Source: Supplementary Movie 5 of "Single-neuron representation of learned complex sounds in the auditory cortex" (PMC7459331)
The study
The authors train head-fixed mice to associate a brief sound with a water droplet, then use two-photon calcium imaging and single-cell recording in the awake animals to study neurons in layer 2/3 of the primary auditory cortex.

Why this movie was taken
It is an example of imaging with the chemical calcium dye Cal-520 (brighter when calcium rises), used alongside the genetically encoded sensor GCaMP6f. The mouse (C57BL/6J) was trained with broadband noise. Five consecutive trials are shown, introduced by a title card such as "Trial 1". Upper left: camera view of the mouse and water spout, under infrared light. Upper right: two-photon image of the cortex, with two cells circled in red and numbered 1 and 2; scale bar 10 µm. Below: calcium traces for Cell 1 and Cell 2 (bar 500% Δf/f) and the licking trace; time bar 5 s. Vertical red lines mark the sound (50 ms); water is pumped 100 ms after it ends.

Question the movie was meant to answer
How do the calcium signals of the two circled cells and the animal's licking behave around the trained sound, and how consistent are they from trial to trial?

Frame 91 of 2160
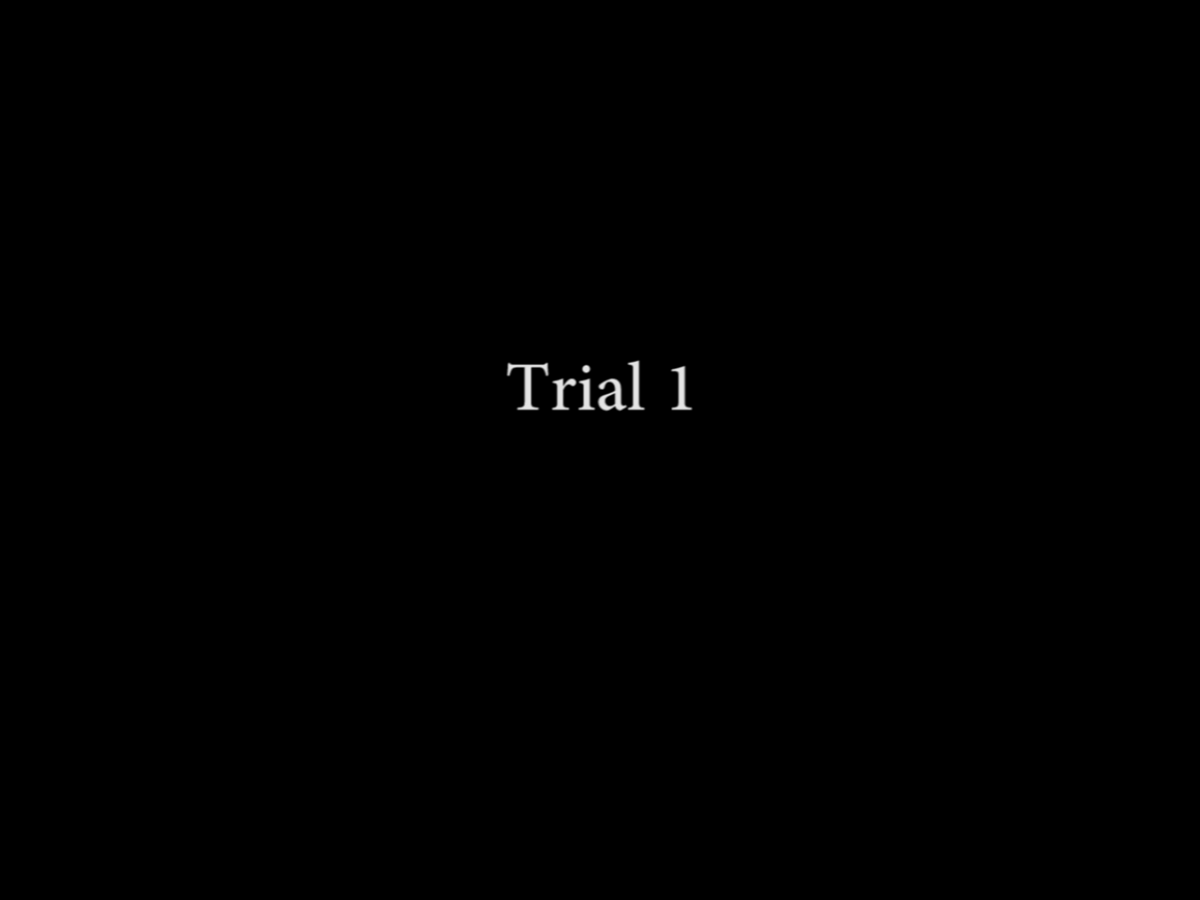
The system is a trained, awake mouse and the layer 2/3 neurons of its primary auditory cortex. Sound transduced in the cochlea normally travels through the brainstem and auditory thalamus to cortex, where layer 2/3 pyramidal cells combine thalamocortical and local recurrent excitation under strong inhibition from interneurons. In earlier work, firing here is typically sparse: most cells answer a given sound weakly, or on only some trials. When a neuron spikes, voltage-gated channels let calcium in, and Cal-520 in the cytosol brightens within tens of milliseconds, then fades more slowly as calcium is buffered and pumped out. A burst of spikes should therefore give a much larger transient than one spike.

This mouse has learned that a 50 ms noise burst predicts water 100 ms after it ends, so the sound probably now drives licking through circuits beyond auditory cortex. Following two cells alongside the licking will test whether each cell responds reliably to the sound, or instead follows tongue movement or reward; because water comes so soon, timing and any licks without sound will matter.

The frame is only the card announcing Trial 1, so the resting state of the cells and animal cannot yet be judged.

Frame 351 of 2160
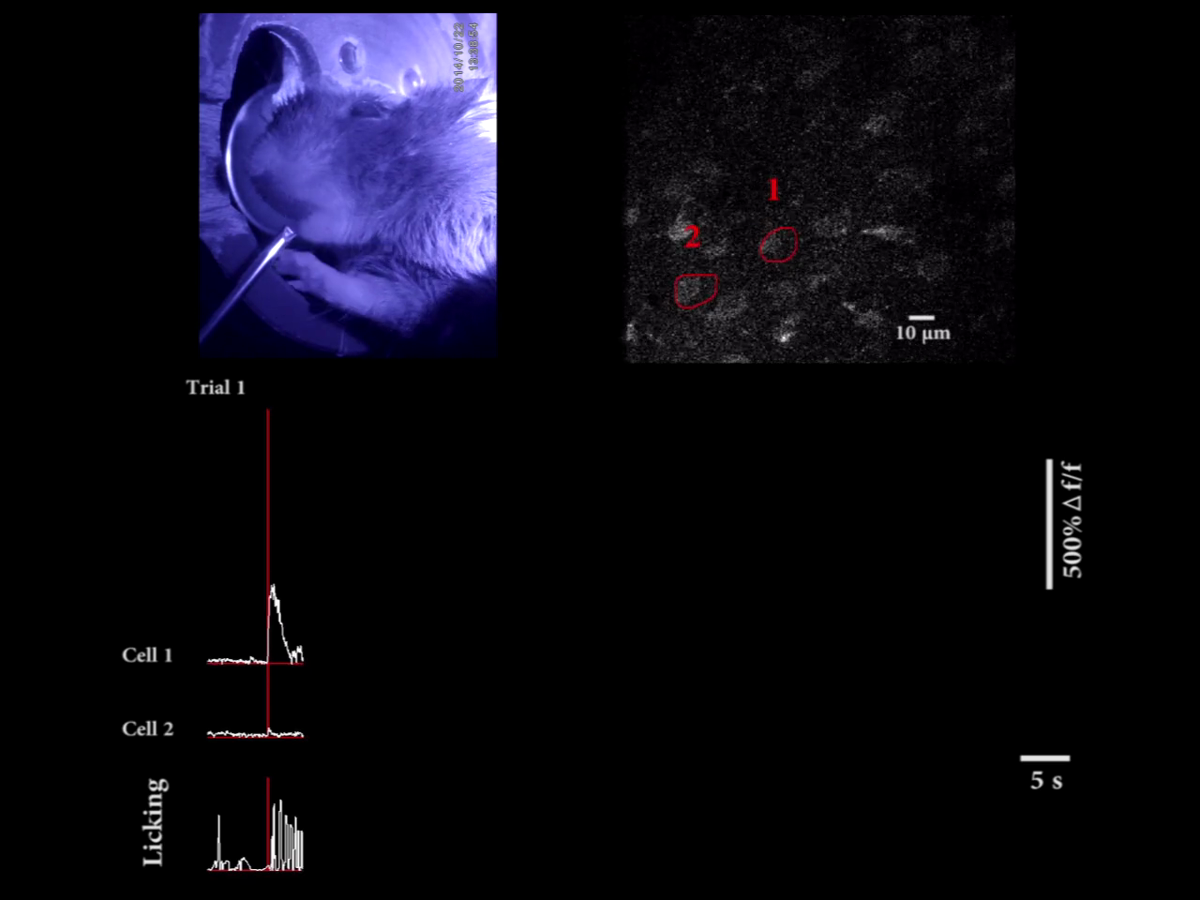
Cell 1 answers the trained noise with a strong calcium surge, while Cell 2, a few tens of micrometres away, shows no clear response of its own. Cell 1 sits near baseline until the sound, then Cal-520 jumps almost vertically to roughly 300% Δf/f, holds briefly and falls back within about 2–2.5 s. A rise that large probably reflects a burst of spikes packed into a short time, with the slower fall set by calcium extrusion, dye unbinding and perhaps some trailing spikes.

The neuropil also answers. The tissue between the cell bodies brightens across the whole field at the sound, before the mouse moves, and fades in under a second, while a dark, vessel-like patch barely changes. Many axons and dendrites therefore probably carry the sound although few somata fire strongly. Cell 2's small blip is no larger than the brightening around it, so it need not be spiking.

The mouse starts a rhythmic lick train a few tenths of a second later, after Cell 1 has begun to rise. Cell 1 also stays quiet during an isolated lick before the sound, so tongue movement alone explains it poorly. Sound, expectation and early reward remain entangled, and one trial says nothing yet about reliability.

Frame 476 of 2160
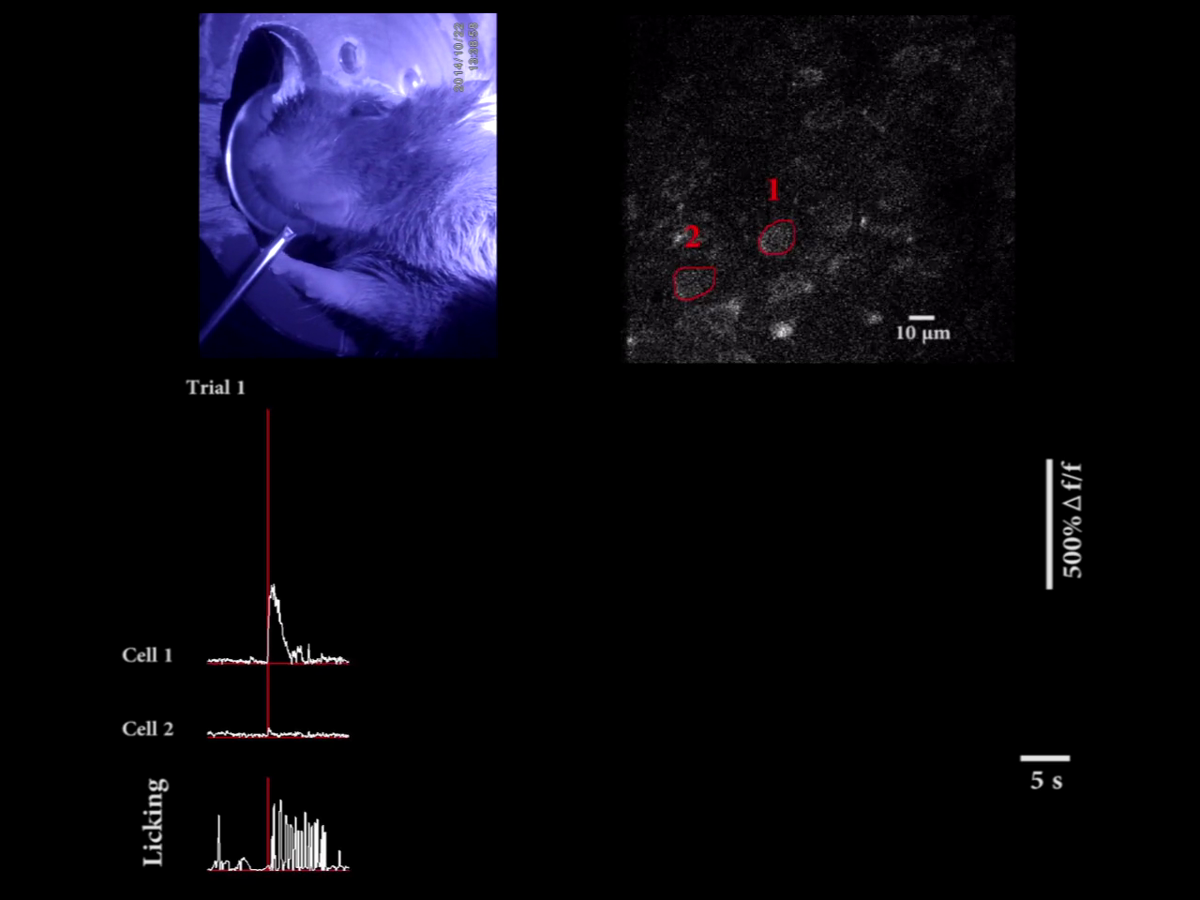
The mouse finishes its reward-driven lick bout while Cell 1 shows no second surge, although the cell is not always in view. Rhythmic licking runs until nearly 6 s after the sound and then stops, apart from one small, late deflection. The brainstem circuit that patterns tongue movements probably keeps running while the mouse collects the droplet, and quiets once the water is gone.

For much of the bout Cell 1 is fainter than its own resting level and its neighbours fade with it, so the tissue has probably moved in depth and a response then could be missed. Cell 1's brief flickers fit the same cause: at the clearest, about 4 s after the sound and less than a quarter of the first peak, the neighbour below it brightens and dims in step. Cell 2 gives no clear transient. By the end of the bout Cell 1 is back at its resting brightness without a surge, which argues against a response to the end of consumption but says less about licking itself. Sound and the first moments of reward remain unseparated.

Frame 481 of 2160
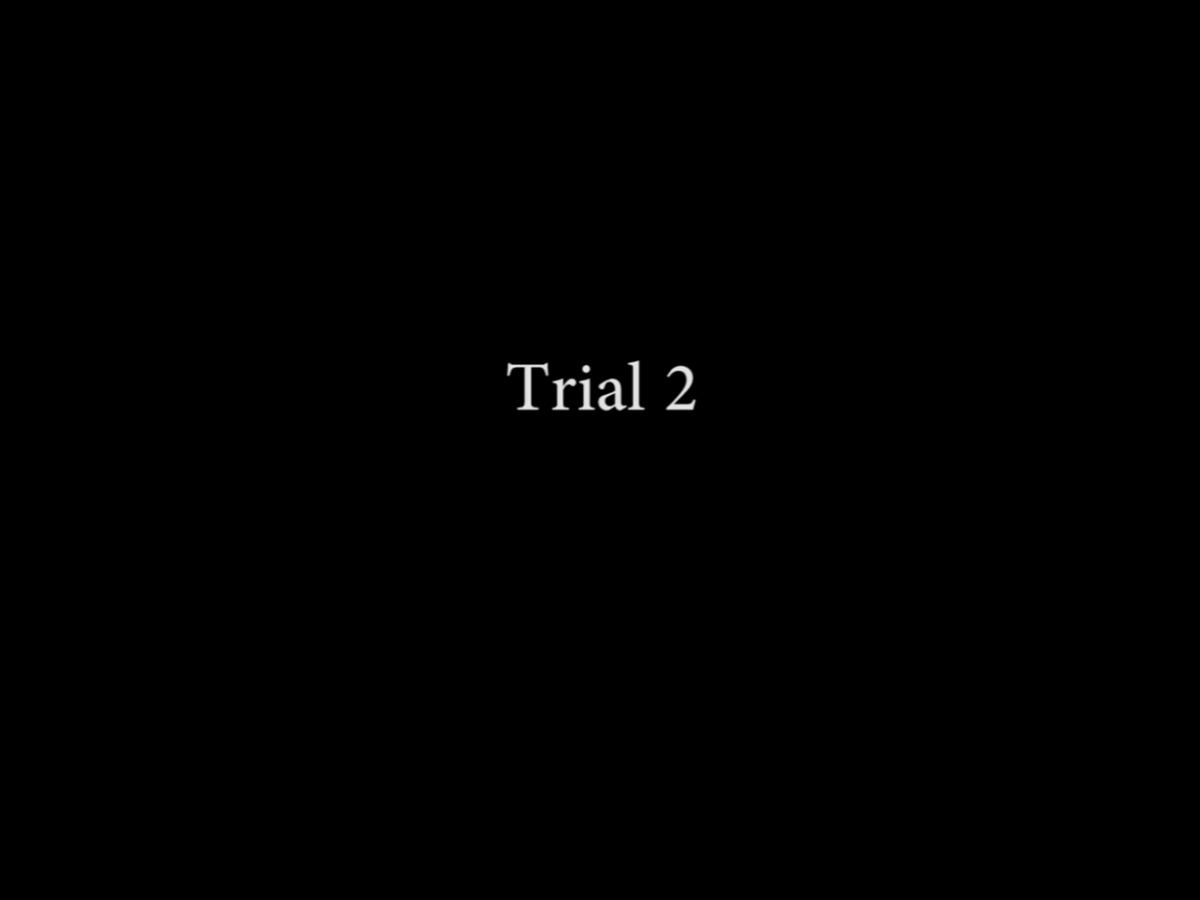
The cells and the mouse are out of view here, because the card announcing Trial 2 replaces the recording, so nothing new can be said about their activity. Trial 1 ended with Cell 1 back near its resting calcium level and the lick bout over, so any residual dye signal from the first surge should not mask a second one.

The repeat tests whether Cell 1's surge belongs to the learned sound or was a chance burst. A similar jump locked to the noise would favour a dependable response, whereas failure despite normal licking would point to the trial-to-trial variability known from other layer 2/3 recordings. A different lick latency with an unchanged calcium onset would help to separate sound from movement.

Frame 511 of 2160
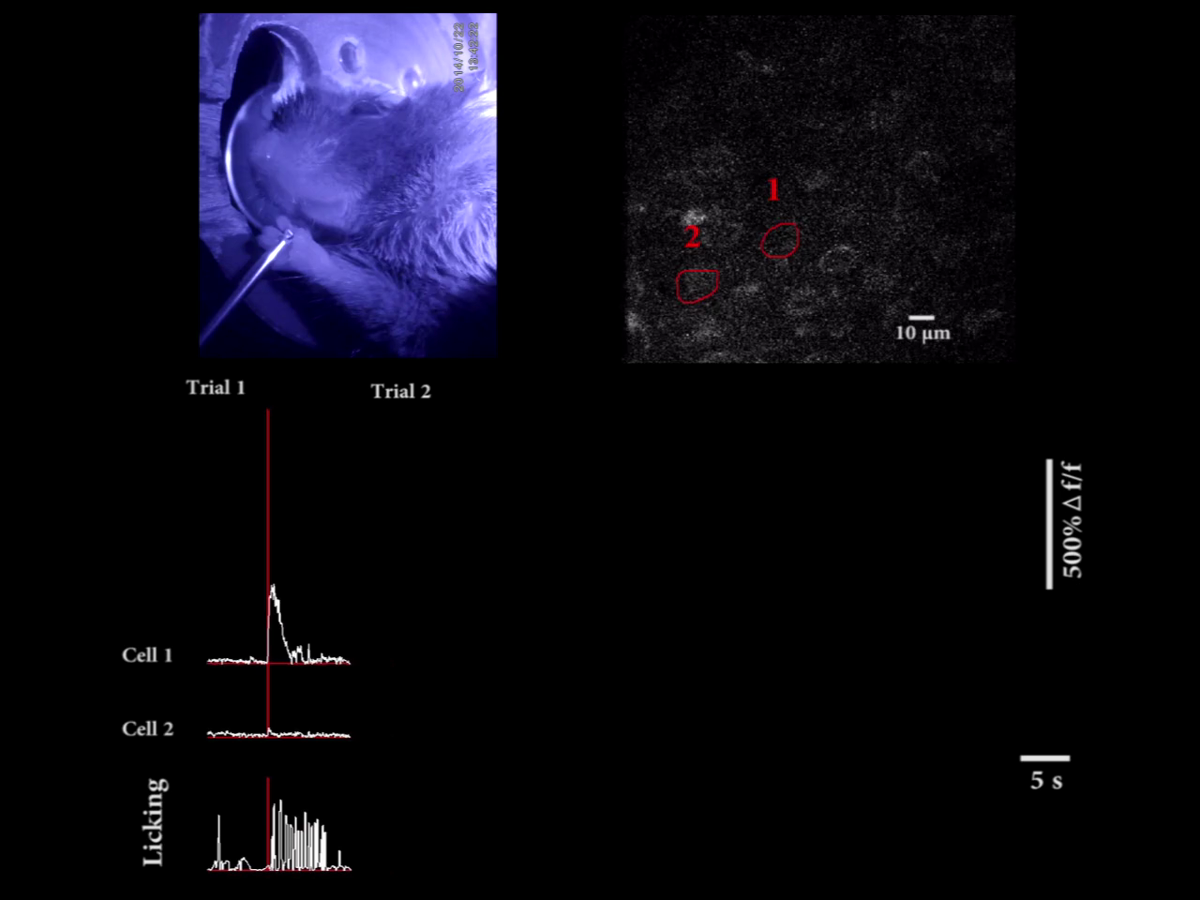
Trial 2 opens with the mouse waiting and Cell 1 out of the imaged plane, so its resting state cannot yet be read. The inside of its outline is only about half as bright as the same cell at rest in Trial 1, and the bright spot that usually lies below it is missing, while other profiles have appeared. The brain has therefore probably shifted in depth, perhaps as the mouse settled, and this darkness says little about Cell 1's calcium. Cell 2 is dimmer than usual for the same reason.

Cal-520 is only weakly fluorescent at resting calcium, which helps explain why a burst can produce such a large fractional rise, but that low baseline has to be judged when the cell is in focus.

The mouse waits with its mouth close to the spout and its paw on the tip, with no clear tongue protrusion. No new calcium or lick trace has been drawn and no sound is marked, so the response has not yet been tested again.

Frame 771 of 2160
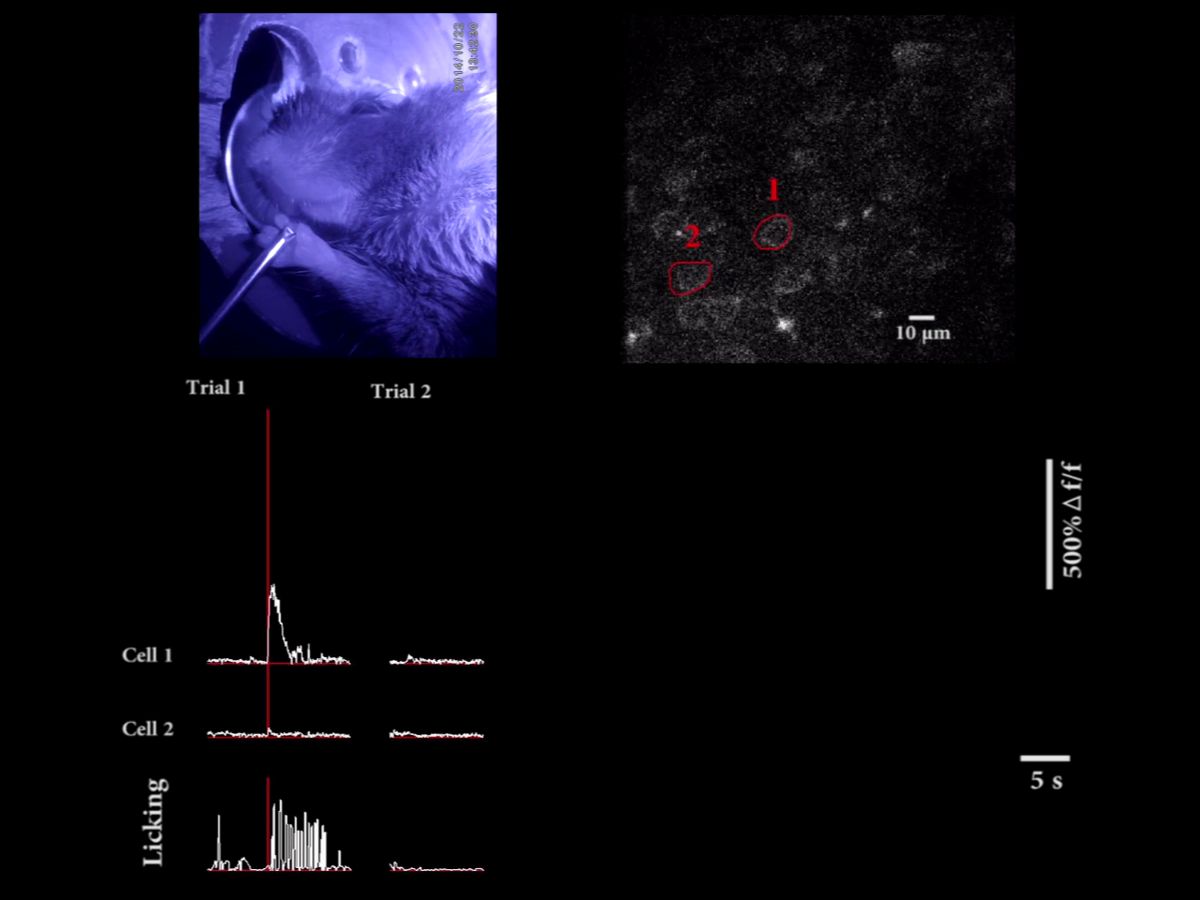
Both neurons stay close to rest while the mouse waits, so the unprompted state of this circuit is quiet. Over about 9.5 s with no sound, Cell 1 makes only one small rise, near 2 s, of roughly 30% Δf/f, about a tenth of its Trial 1 surge. At that moment the tissue brings Cell 1 and several other profiles back into plane, and the cell then holds its ordinary resting brightness, so a change of focus explains most or all of it. One or two spontaneous spikes cannot be excluded. For the following 7–8 s Cell 1 is in view and shows no transient, and Cell 2 shows none either.

The mouse makes no clear lick, only slight deflections at the start. The wait already exceeds the 6 s before the Trial 1 sound. If the delay varies, the mouse cannot easily time the noise and must listen for it. Cell 1 also shows no ramp at the 6 s point, which argues against a response to elapsed time alone.

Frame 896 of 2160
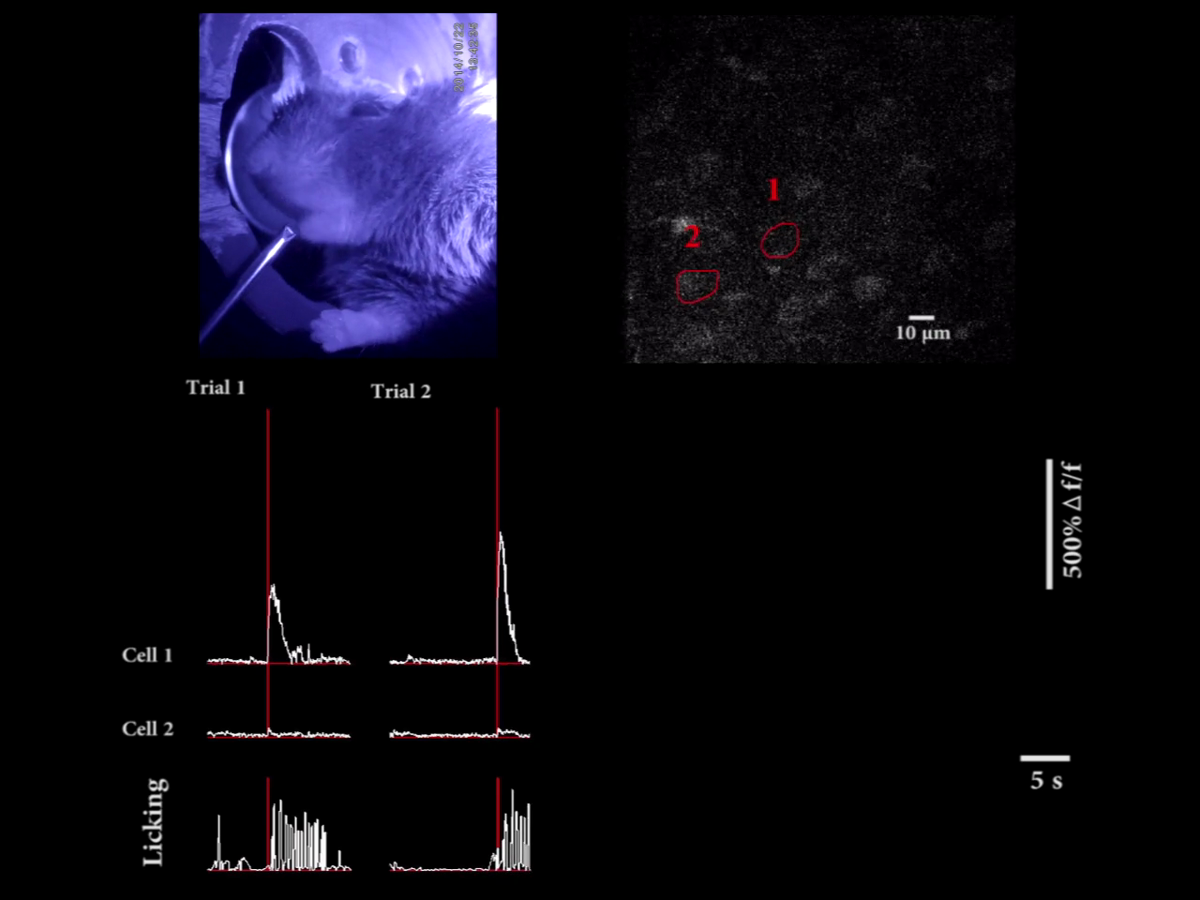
Cell 1 repeats its response to the learned noise and strengthens it: Cal-520 leaps from rest to about 500% Δf/f, against 300% in Trial 1, and has lost most of that within 2 s. The timing held even though the noise came about 11 s into this trial rather than 6 s, so the burst is tied to the cue and not to the wait. Its size varies, probably through more or tighter spiking.

The neuropil brightens again across the field at the sound, and Cell 2's abrupt rise of about 20% matches the tissue around it. Cell 2 then stays slightly raised for about 2 s, but from 0.75 s the plane has changed, so that part is unreliable. An uncircled cell at the field's edge doubles in brightness at the sound, and the neighbour just below Cell 1 flares about a second later, probably a delayed burst.

The mouse stirs at the spout just before the sound while Cell 1 and the neuropil stay dark, and strong licking builds nearly a second afterward, later than in Trial 1. Cell 1 also fires before the forepaw drops. Both facts weaken a motor explanation, but sound and early water still overlap. A later tissue shift takes Cell 1 out of view and hides the end of its decay.

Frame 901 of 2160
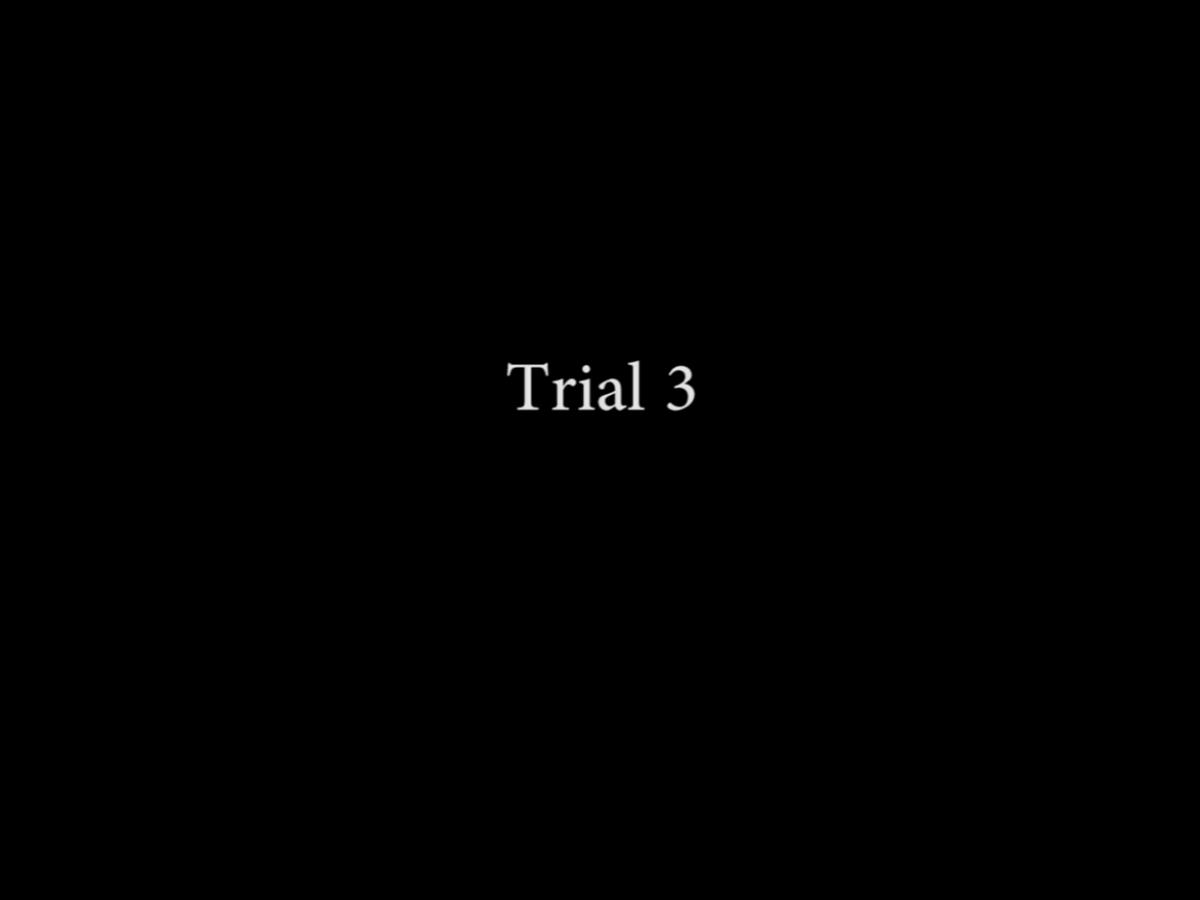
The Trial 3 card hides the animal and cortex, so this moment shows no new activity. Trial 2 closed with the mouse still licking hard, about 3 s after the noise, and with Cell 1 out of plane. Cell 1 had already lost most of its peak before the tissue moved, so its burst was again short beside the lick bout, but whether it reached full rest was not seen. The recording also stops too early to show how long that bout lasted.

Two out of two large responses suggest that the noise drives Cell 1 dependably, which would be unusual beside the sparse, unreliable firing typical of layer 2/3. The third trial can show whether the rise from 300% to 500% Δf/f was a trend or ordinary variation in spike number, which attention or arousal could alter. It also tests whether the field-wide neuropil response recurs. Cell 2's small blips have so far been no larger than that surrounding signal, so a repeat would not by itself show auditory drive to Cell 2.

